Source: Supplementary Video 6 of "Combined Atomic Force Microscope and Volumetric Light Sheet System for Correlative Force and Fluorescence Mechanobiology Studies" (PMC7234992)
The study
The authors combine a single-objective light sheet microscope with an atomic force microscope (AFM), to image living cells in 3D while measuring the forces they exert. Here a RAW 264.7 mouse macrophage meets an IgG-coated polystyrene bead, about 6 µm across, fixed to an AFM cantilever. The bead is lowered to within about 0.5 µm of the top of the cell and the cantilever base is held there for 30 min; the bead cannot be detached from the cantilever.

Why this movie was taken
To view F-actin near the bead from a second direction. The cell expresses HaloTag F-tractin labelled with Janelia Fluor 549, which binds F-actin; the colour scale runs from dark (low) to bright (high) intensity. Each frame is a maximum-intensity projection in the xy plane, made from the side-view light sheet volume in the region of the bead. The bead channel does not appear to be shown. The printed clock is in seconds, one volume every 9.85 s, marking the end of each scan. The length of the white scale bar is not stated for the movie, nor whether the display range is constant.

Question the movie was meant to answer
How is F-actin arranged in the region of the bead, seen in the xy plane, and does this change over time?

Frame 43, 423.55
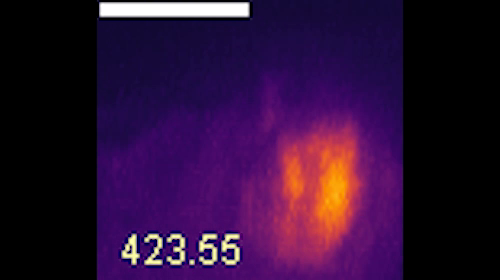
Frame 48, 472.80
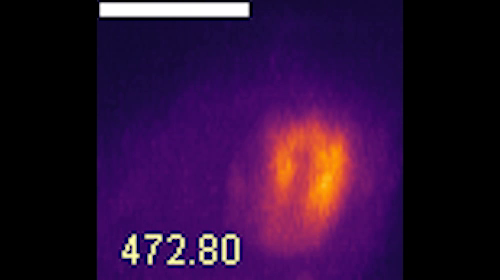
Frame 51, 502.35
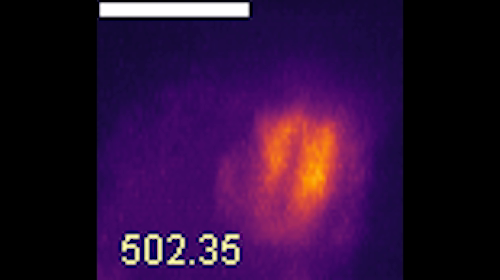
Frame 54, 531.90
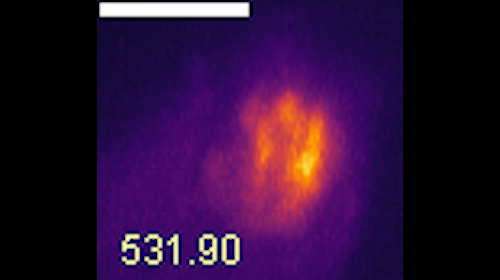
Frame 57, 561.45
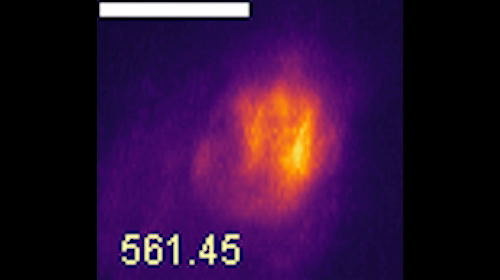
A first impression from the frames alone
Nested F-actin: a small inner horseshoe inside a much wider fainter shell. Seen: the centres of the bright arms lie only about 0.3 of a scale bar apart, while the rounded outer outline from about 600 s is close to 0.9 of a bar wide, so the two differ roughly threefold. For the arms to be opposite walls at the equator of a 6 µm bead, the bar would have to be about 20 µm, and the outer outline would then be about 18 µm, which is broad for a RAW cell structure. Inference: with a shorter bar, the bright horseshoe may be actin at the contact footprint or base near the bead's underside, and the outer shell may be the real cup wall or cell shoulder. The notes mostly treat the arms as the wall. Two concentric actin zones, base and wall, would be a different architecture.

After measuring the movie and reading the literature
Bright actin under bead, fainter rim around it
In one macrophage seen from above, the brightest actin most likely lies beneath the bead and the wide faint outline is the wall of the same cup higher up the bead; the base location and the bead-sized outline are already in the paper's Figure 5.

What could not be tested comes first: there is no raw volume and no bead channel, so nobody can here measure actin radius at each height. Everything about height is inferred from two renderings of one cell.

When a macrophage starts to swallow a bead, actin gathers where the cell first touches it, and a wall then climbs the sides. From above, floor and wall overlap. The first reader noticed that the bright arms are about three times closer together than the faint outline is wide, and asked whether the arms are floor rather than wall.

The measurement holds in this one cell. The arms are 0.27-0.33 of a scale bar apart and the outline mostly 0.9-1.0 bar wide at about 480-870 s. The missing scale comes from Fig. 5c, which shows the 866.8 s frame with a 2 µm bar; matched landmarks make the movie's bar about 5 µm. The arms are about 1.5 µm apart, as the paper says of its spots, and the outline is close to the circle the authors drew. An 18 µm shell is ruled out.

Video 5 shows the same cell from the side. I matched flickers between the movies. Columns correspond in mirrored order (rank correlation -0.99). In 14 of 14 settings the dominant arm matched the low part of the cup and the left margin the high part. For frames 43-112 the trend was -0.62, with 0 of 29 time-shifted controls as strong. Against this, a slower filter (21 of 51 controls as strong) and the late frames alone (11 of 30) show no significant trend; the narrow arm may lie in the neck below the cup; the upper edge and right lobe gave no rim match. The up-down direction is untested.

So the reader was probably right that the dominant arm is at the base and the outer left margin is wall. 'Two concentric zones, a different architecture' is not supported: the arms are off-centre, spots lie between them and the margin, and one bowl is simpler. Two of two other cells show, by eye, a bright floor with thinner walls.

The paper already places these structures 'at the base' and 'around and underneath the bead tip' and draws the outline. It does not compare the zones or their timing. The nearest paper, a 2026 preprint in the same cell line, describes basal podosomes, then rim teeth and a ring. What is left is a scale and height correction in one cell. Cause and separate control of floor and rim actin are untested.

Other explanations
1. Arms are opposite equatorial walls (20 µm bar): contradicted by the Fig. 5c scale; <2%.
2. Outer shell is the cell shoulder or out-of-focus blur: the margin flickers with rims rather than base and contains discrete spots, but the right lobe and upper edge gave no rim match; about 10%.
3. The narrow arm is actin in the neck under the cup, not on the floor: allowed by a check (rows 109-128); about 35% for that arm.
4. Two separately controlled actin zones, base and wall: base and rim traces differ, but arms are eccentric, spots fill the space between, and Videos 3 and 4 mostly show one continuous bowl, with a dip between floor and wall in some Video 3 frames. Not excluded; about 15%, as an addition to the bowl reading.
5. One tilted wall (the first reader's refuter): tile heights rise to both sides (row 56 left, 58 right, 99 in the middle); about 8%.
6. Display or projection artefact: columns recur in an independently rendered movie; <3%.
These are not exclusive.

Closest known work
Nearest: PMC13142426 (opened; 2026 preprint): RAW 264.7 and IgG particles in 3D; 'basal podosomes' at the bead's base first, then hotspots and 'actin teeth' near the rim, then a ring. Same: base first, upper wall later. Differs: free deformable particles, no cantilever, mutants, many cells. Left as new here: only that a similar base-then-wall order is seen in 1 cell on a bead that cannot be swallowed.
PMC6425032 (opened; Barger 2019, cited by the source): punctate actin adhesions at the bead-membrane interface in 3D cups, moving behind the cup edge. No base/outer size comparison in the passages read.
PMC8585483 (opened): discrete actin teeth in a ring, actin and force profiled from cup base to rim; deformable targets.
PMC9329332 (opened): ring of podosomes of radius 1.83 µm on flat IgG disks; no cup.
PMC9560619 (not opened): model of podosome rosettes.

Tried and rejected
Native pixel size from interpolation period: other periods dominated. Matching axes by bulk motion: both Video 6 axes co-move with Video 5's horizontal, so not decisive; column flicker settled the horizontal axis, the vertical stayed untested. Circle fits in Videos 3 and 4: some failed (Video 3 frame 240, Video 4 frame 245), Video 3 radii sat at the search limit and displays saturate, so used as pictures. Bar detection in Videos 3 and 4 failed. Slower filter and late-frame versions of the height test came out negative and are reported above.

